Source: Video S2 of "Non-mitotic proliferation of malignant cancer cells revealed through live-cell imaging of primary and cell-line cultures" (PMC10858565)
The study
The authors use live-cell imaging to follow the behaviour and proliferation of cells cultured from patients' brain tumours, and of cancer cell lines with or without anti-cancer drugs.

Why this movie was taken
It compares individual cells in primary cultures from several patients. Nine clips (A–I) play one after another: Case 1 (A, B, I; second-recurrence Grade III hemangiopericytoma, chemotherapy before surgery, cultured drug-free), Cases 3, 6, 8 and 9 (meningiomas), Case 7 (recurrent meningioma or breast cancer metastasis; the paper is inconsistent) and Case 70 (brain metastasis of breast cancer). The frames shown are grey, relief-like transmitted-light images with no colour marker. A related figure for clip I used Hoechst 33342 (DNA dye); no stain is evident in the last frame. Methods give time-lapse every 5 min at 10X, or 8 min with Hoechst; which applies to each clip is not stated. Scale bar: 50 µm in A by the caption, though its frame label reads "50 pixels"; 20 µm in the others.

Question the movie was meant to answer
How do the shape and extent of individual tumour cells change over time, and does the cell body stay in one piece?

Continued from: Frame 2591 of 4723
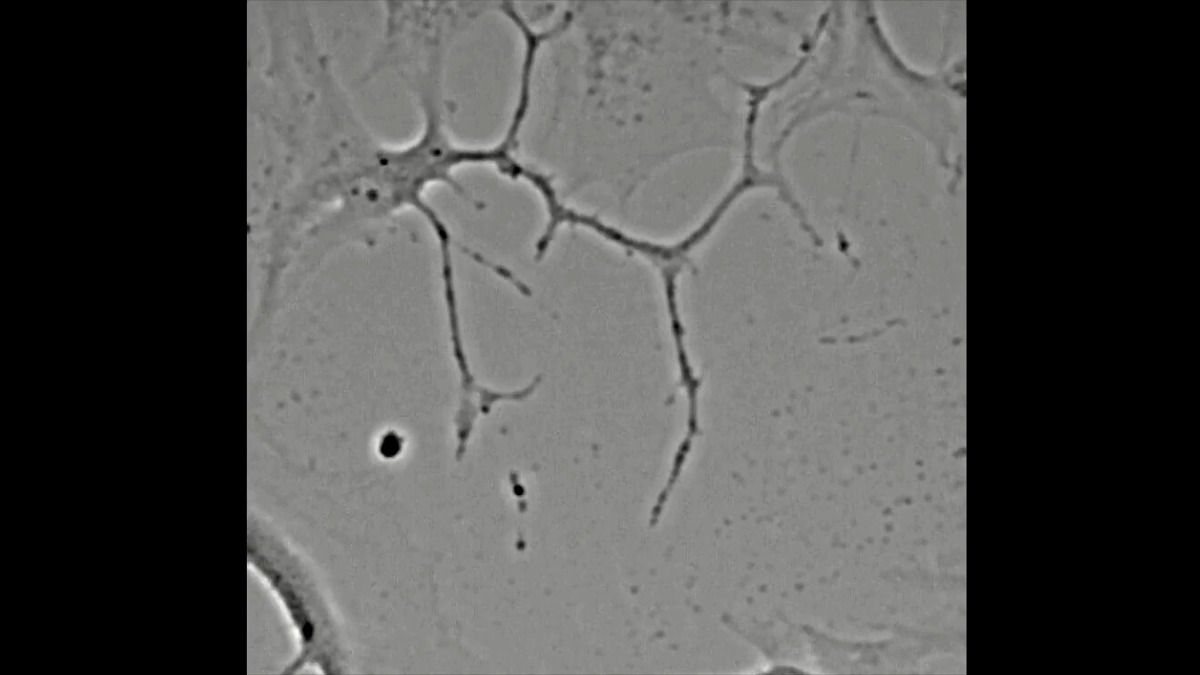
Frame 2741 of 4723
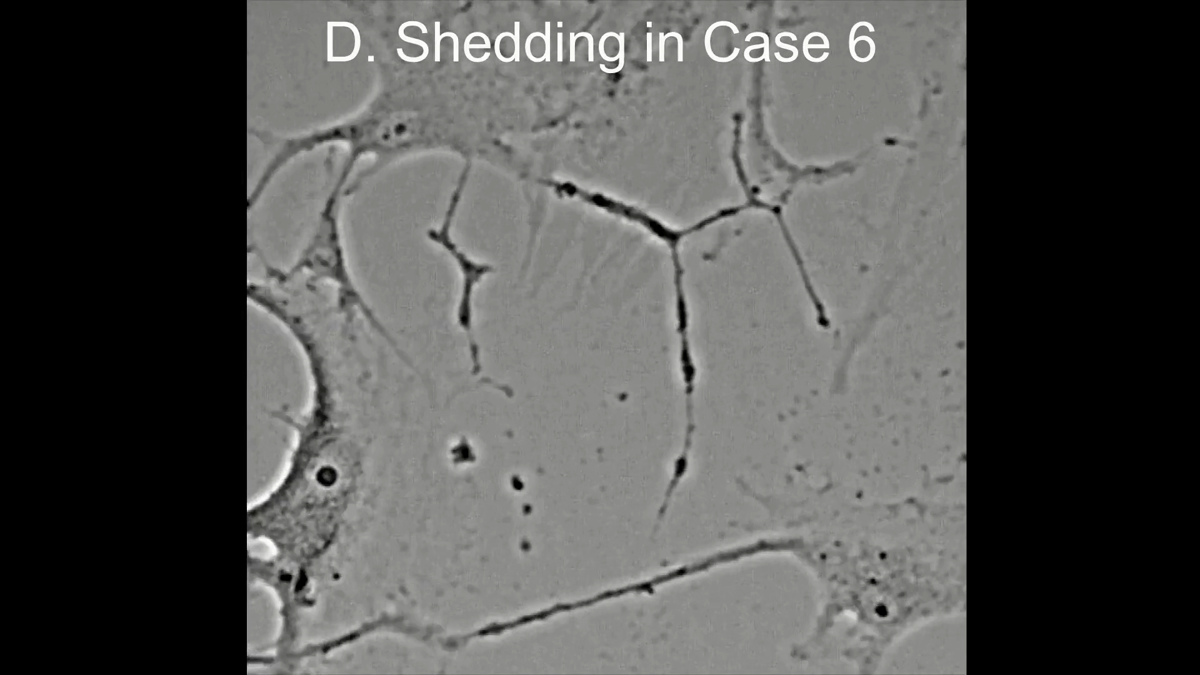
The Case 6 cell (the label confirms the case) moves away from its branched process, which it nearly or fully gives up as one large piece. Early on, cytoplasm still runs from the body into the branches. As the body shifts and reshapes, the neck thins to a thread while cytoplasm pools in a thick rod beside the fork. That rod then ends bluntly at the edge of the cell's newly spread lamella, so a hidden bridge remains possible. The forked tree stays largely in place and beads unevenly, as expected for an adherent tube whose supply is failing. Faint streaks nearby are probably retraction fibres.

The cell's second process is not simply lost: its neck thins, thickens again, then becomes a thin link as the tip draws up, leaving a wispy strand beyond it.

Three beads below never rejoin, supporting their being isolated. But a branch soon reaches the speck I suggested as a fragment at the far tip, weakening that reading.

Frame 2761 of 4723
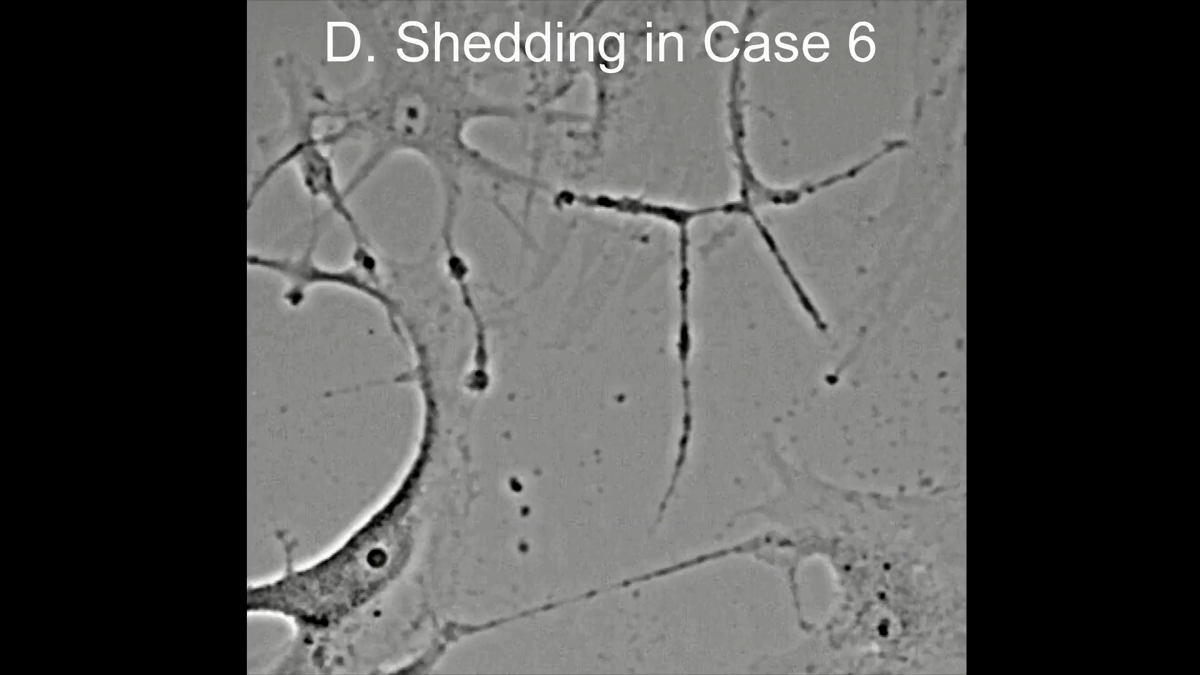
The Case 6 cell pulls its lamella back but has not cleanly released the branched tree. Its sheet shrinks into a narrow arm whose faint tip still points to the rod's knobbed end, so the hidden bridge I raised remains possible. The rod straightens as its fork shifts, showing that the tree is still under tension, and a thicker process from above now runs into the far node. Contact there is likely; fusion is not shown.

The second process reclaims material. The star-shaped clump beyond its wispy strand is drawn up early and becomes the terminal bead. It was therefore probably tethered all along, a warning that apparent gaps can hide fine threads. The three beads below still do not move, so they remain the better candidates for isolated pieces.

The cell at the left moves its nucleus away, stretching its concave margin into a thin arc and trailing a beaded retraction fibre. The lower cell's thick process thins but stays continuous, probably draining.

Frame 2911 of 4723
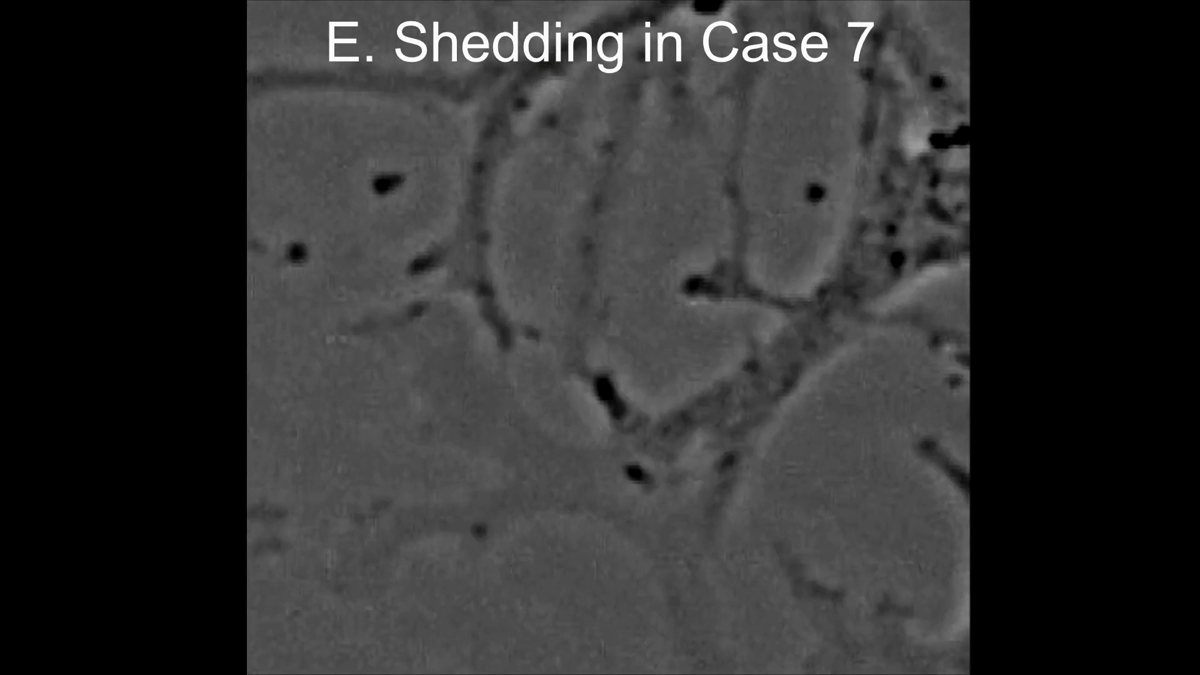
The Case 6 cell sheds one branch of its tree and its second process. The cell body re-extends an arm to the rod's knobbed end, and the two become visibly continuous and move together. The downward branch then parts at the fork. The bent rod springs nearly straight, showing that the branch had been pulling on it, while the branch stays on the substrate and draws its contents into a dense head with a beaded tail. It probably sealed and kept some contractility, as the head later stretches out again.

The second process meets another fate. Its upper link to the body thins and parts early, and the loose, beaded length lies against the left cell's advancing sheet. Its dense end is pulled along as that cell's arm moves, comes to lie on the arm, and is later no longer distinct. The left cell has probably captured it, but adhesion, fusion and engulfment cannot be told apart.

The long bridge below breaks early and recoils, leaving a faint beaded strand. The left cell's nucleus leaves view, while its process branches and beads toward a granular clump, so a nucleus-free piece is possible but not shown.

The movie then cuts to Case 7. A granular, branched cell holds slender processes across open substrate; nearby dense bodies are of unknown origin, and shedding cannot be judged yet.

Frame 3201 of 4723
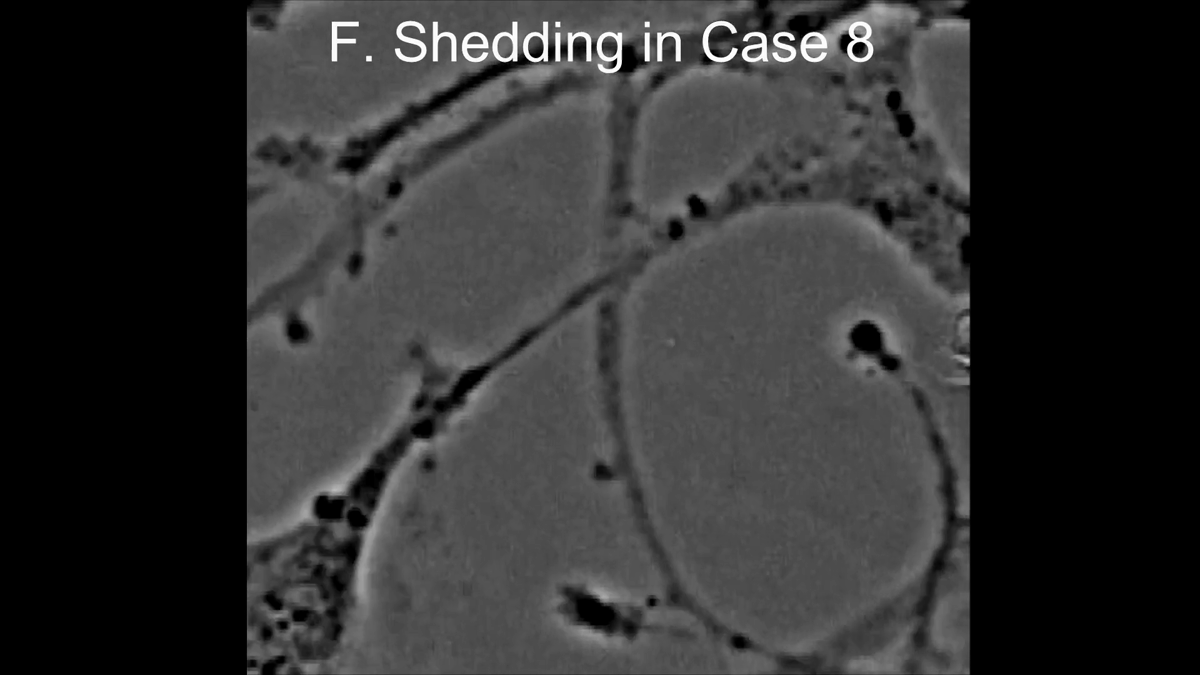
The granular Case 7 cell holds part of a network of processes that continually make and break contacts. Its broad arm extends away and thins into a long strand, meeting processes from above. Another granular body later appears at the strand's far end, so the strand now spans two bodies, though fusion is not shown. The central process also grows downward across this bridge, probably by protrusion along the substrate.

The thin, beaded process on the granular cell's flank still touches the cell late in the interval, then parts quickly. Its free end thickens into a rounded bulb, as expected if tension is released and cytoplasm flows back. It remains joined below, so this is separation without an isolated fragment. The process crossing the bridge then snaps. Its lower half recoils at once into a thick rod and draws up into a dense clump near its base, still joined by a thin strand to the network below. The clump is therefore cytoplasm cut off from its upper source but tethered at the other end, so it is not yet a free fragment.

The label now says Case 8, yet these cells match the preceding field, so the label probably changed before the picture.

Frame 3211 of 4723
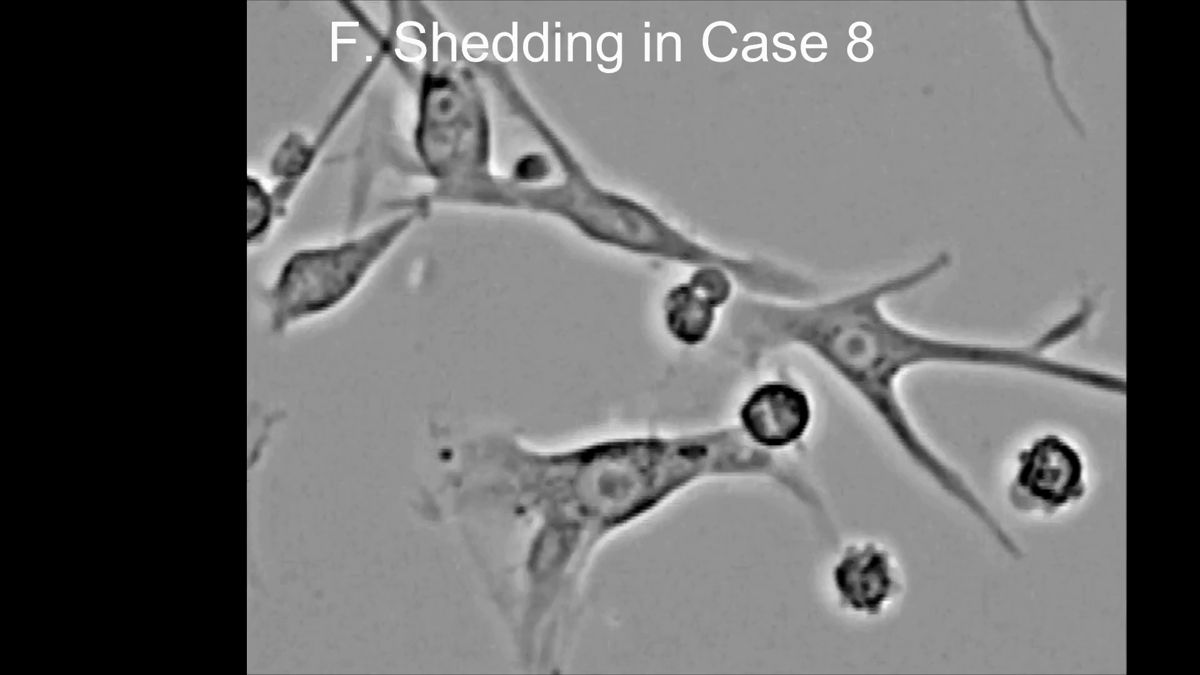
The movie cuts to Case 8, a meningioma, so nothing here continues from the Case 7 network, and the outcome of that cell's dense clump stays open. The new cells are sparse and strongly branched. The star-shaped cell holds its nucleus, with a prominent nucleolus, at the hub of several tapering processes. Its smooth, inward-curved margins between them suggest actomyosin tension resisted by adhesions near the tips. One long process carries a thick side branch and still looks continuous with the body, so cytoplasm reaches well away from the nucleus. These are the places to watch for thinning and separation.

The lower cell spreads a thin, ragged sheet on one side, and an oval body at its base could be a second cell or nucleus. Spindle cells above form a chain, but contact cannot be told from fusion. The compact rounded bodies, two with knobbly, possibly blebbing surfaces, may be dying, dividing or loosely attached cells, or earlier shed pieces. No shedding can be judged yet.

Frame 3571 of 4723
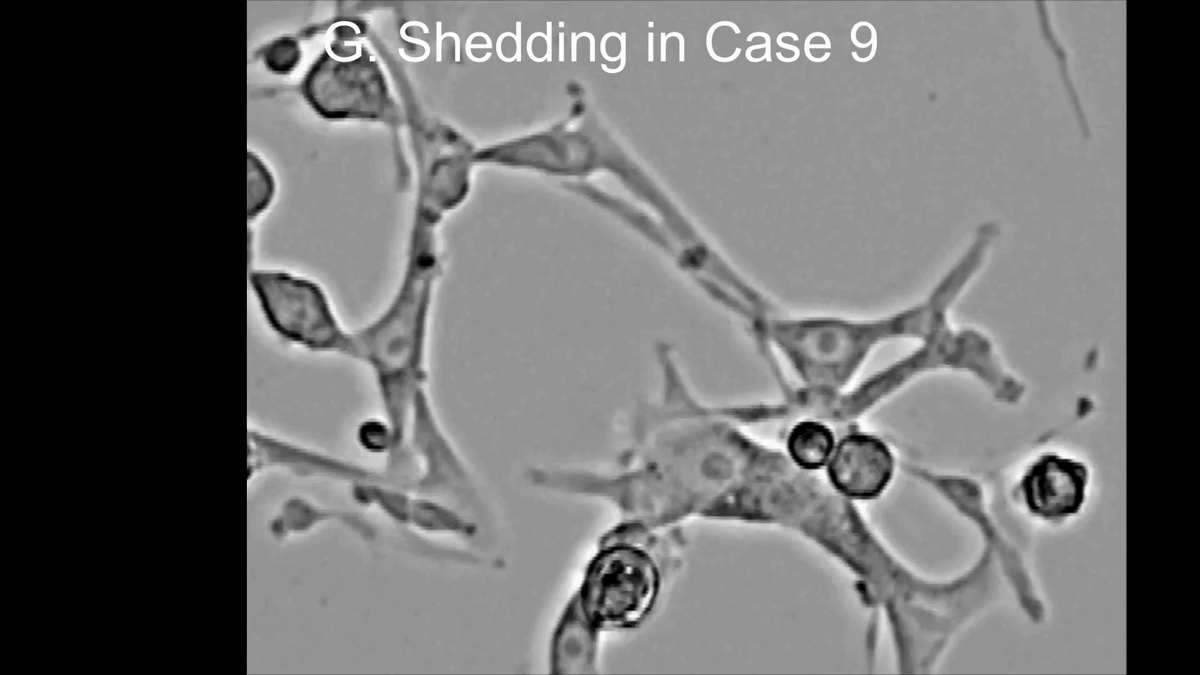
The Case 8 cells pass cytoplasm out along shared, tense strands and finally leave pieces of a process behind. The star-shaped cell's long process thins early to a thread, while a spread fork and a dense distal knob stay put, probably held by adhesions. The spindle cell above extends to the same fork, so its ownership becomes uncertain. The knob's thread persists for most of the interval and then fails late in two steps. It first breaks near the far end, leaving a small speck while the rest recoils into a bulb at the fork. The fork then withdraws and leaves the bulb behind as well. A faint streak still trails from the bulb, so a fine tether is not fully excluded.

The lower cell spreads, touches the star cell and sends out a curved arm. A bridge linking it to spindles on the left also breaks late, its free end drawing into a bulb. One dense spindle remains beside the gap, possibly nucleus-free cytoplasm, but faint strands still run next to it.

The knobbly rounded body beyond the fork neither spreads nor divides, which suggests a dying cell or inert remnant. The label reads Case 9, but this is still the Case 8 field.

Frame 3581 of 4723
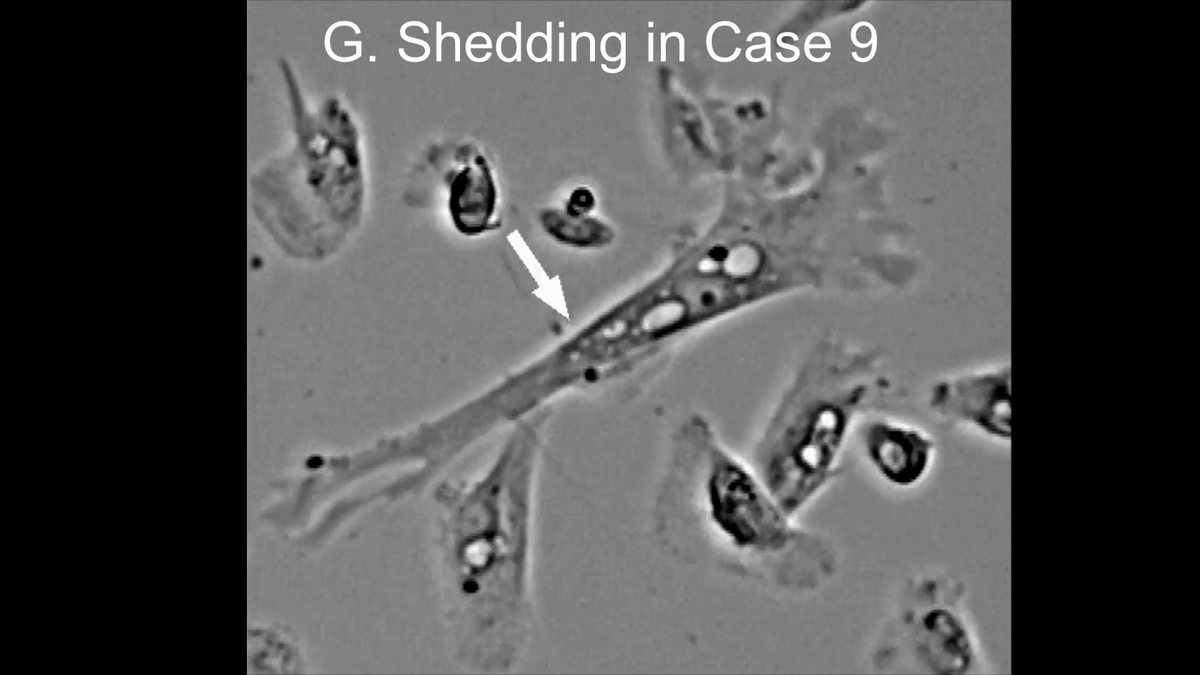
The movie cuts to Case 9, a meningioma, so the faint tether near the Case 8 pieces stays unresolved. The long central cell is strongly polarised, probably migrating toward its broad fan. That fan is an active lamella: its separate finger-like lobes quickly reshape into a more ragged, ruffled edge, as expected for cycles of actin growth and withdrawal. Behind it, the cell tapers into a long tail with a forked end, probably still held by adhesions. The authors' arrow marks where the vacuole-filled body narrows into this paler tail. Cytoplasm is still continuous there, so nothing has been shed.

Clear vacuoles also fill several neighbours; they could reflect fluid uptake or stress. A lower cell's tip reaches the tail, where contact is likely but fusion cannot be judged. The small cells with dense bodies and thin skirts reshape their margins, so they are probably living cells and not inert pieces; they could be tumour cells or macrophages.

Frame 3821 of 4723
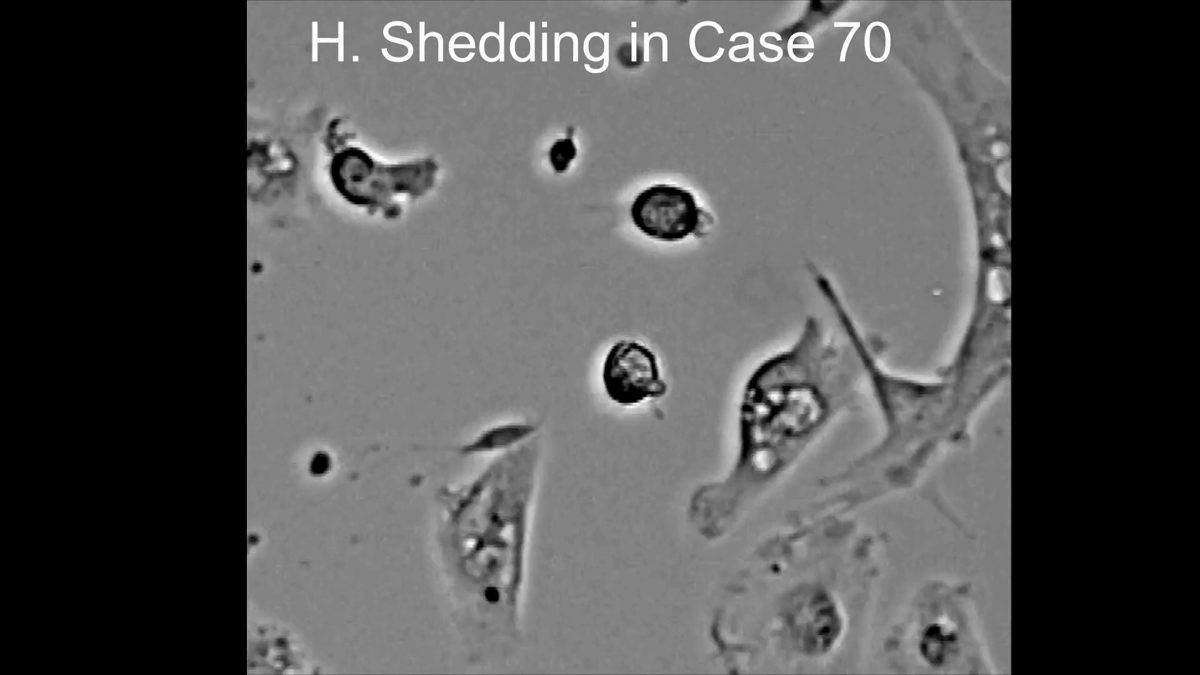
The central Case 9 cell leaves part of its tail behind as it migrates away. Its vacuole-filled body advances first while the tail stays thick. The tail then drains quickly into thin threads, and its two knobbed ends merge into a small dense spindle beside the lower cell, with faint beads along the old track. As the body moves on, no link back to it remains visible, so front traction probably outpaced rear release.

The spindle is not fixed in place. A small cell joins it by a fine strand, rounds up, and draws it off the lower cell's tip. The piece then travels with this rounded cell, hanging on its surface. When the rounded cell comes back against the lower cell, the piece is set down near its original site, a thread runs from it toward the beads, and the rounded cell moves off without it. Judged by shape and position, this is the same piece being carried out and back; a tether may have helped the return. Changing between spread and round forms supports these small cells being alive, perhaps macrophages.

The second arrowed process thins and is gone later, but retraction and shedding cannot be separated. The label reads Case 70, yet this is still the Case 9 field.

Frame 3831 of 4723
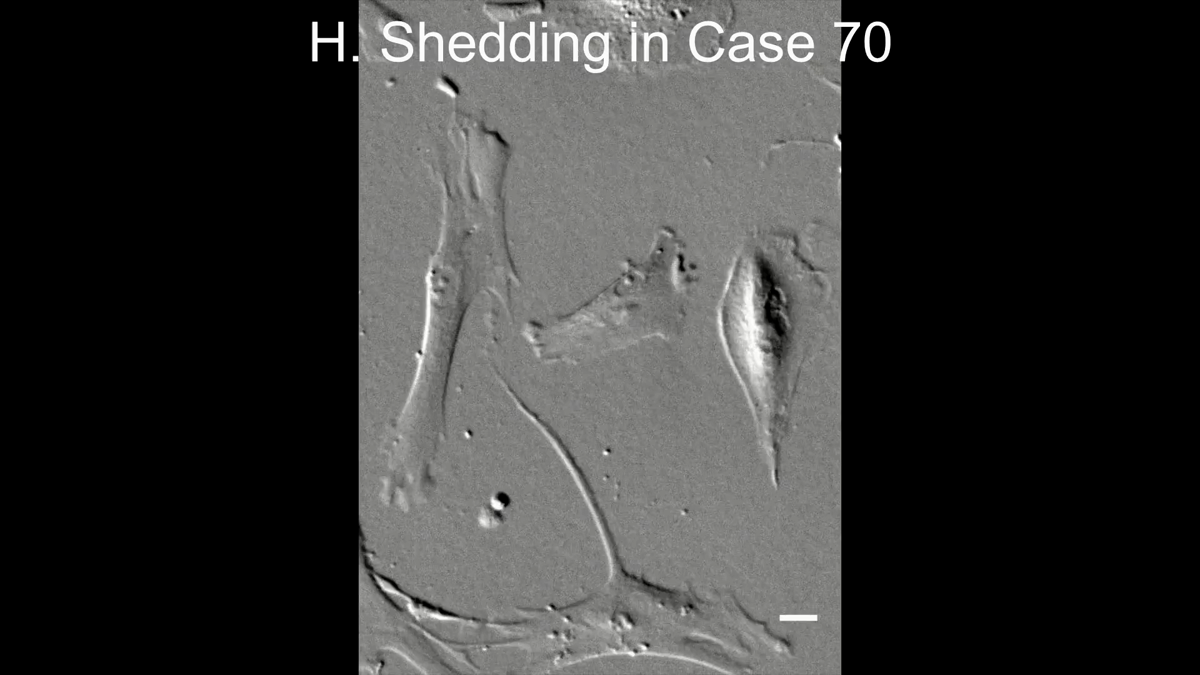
The movie cuts to Case 70, a brain metastasis of breast cancer, so nothing here continues from Case 9. These cells are sparse, flat and elongated, with little of the tight cell-to-cell contact typical of epithelium. They could be tumour cells in a mesenchymal state or stromal cells from the same tissue; without a marker the two cannot be separated.

The thick spindle cell holds a tall body that tapers to a sharp tail, while a thin, ruffled lamella spreads along its opposite flank and end. It is probably polarised, with actin growth in the sheet and adhesion holding the tail. The lower cell sends a long, curved process toward the flat, ragged-ended cell; it fades before a clear contact, so a fine link is possible.

Between them lies a thin, granular sheet with no visible bridge. Near its upper edge a faint oval outline encloses a round spot, the appearance of a nucleus with its nucleolus, so it is more likely a very flat whole cell than an earlier shed piece. No shedding can be judged yet.

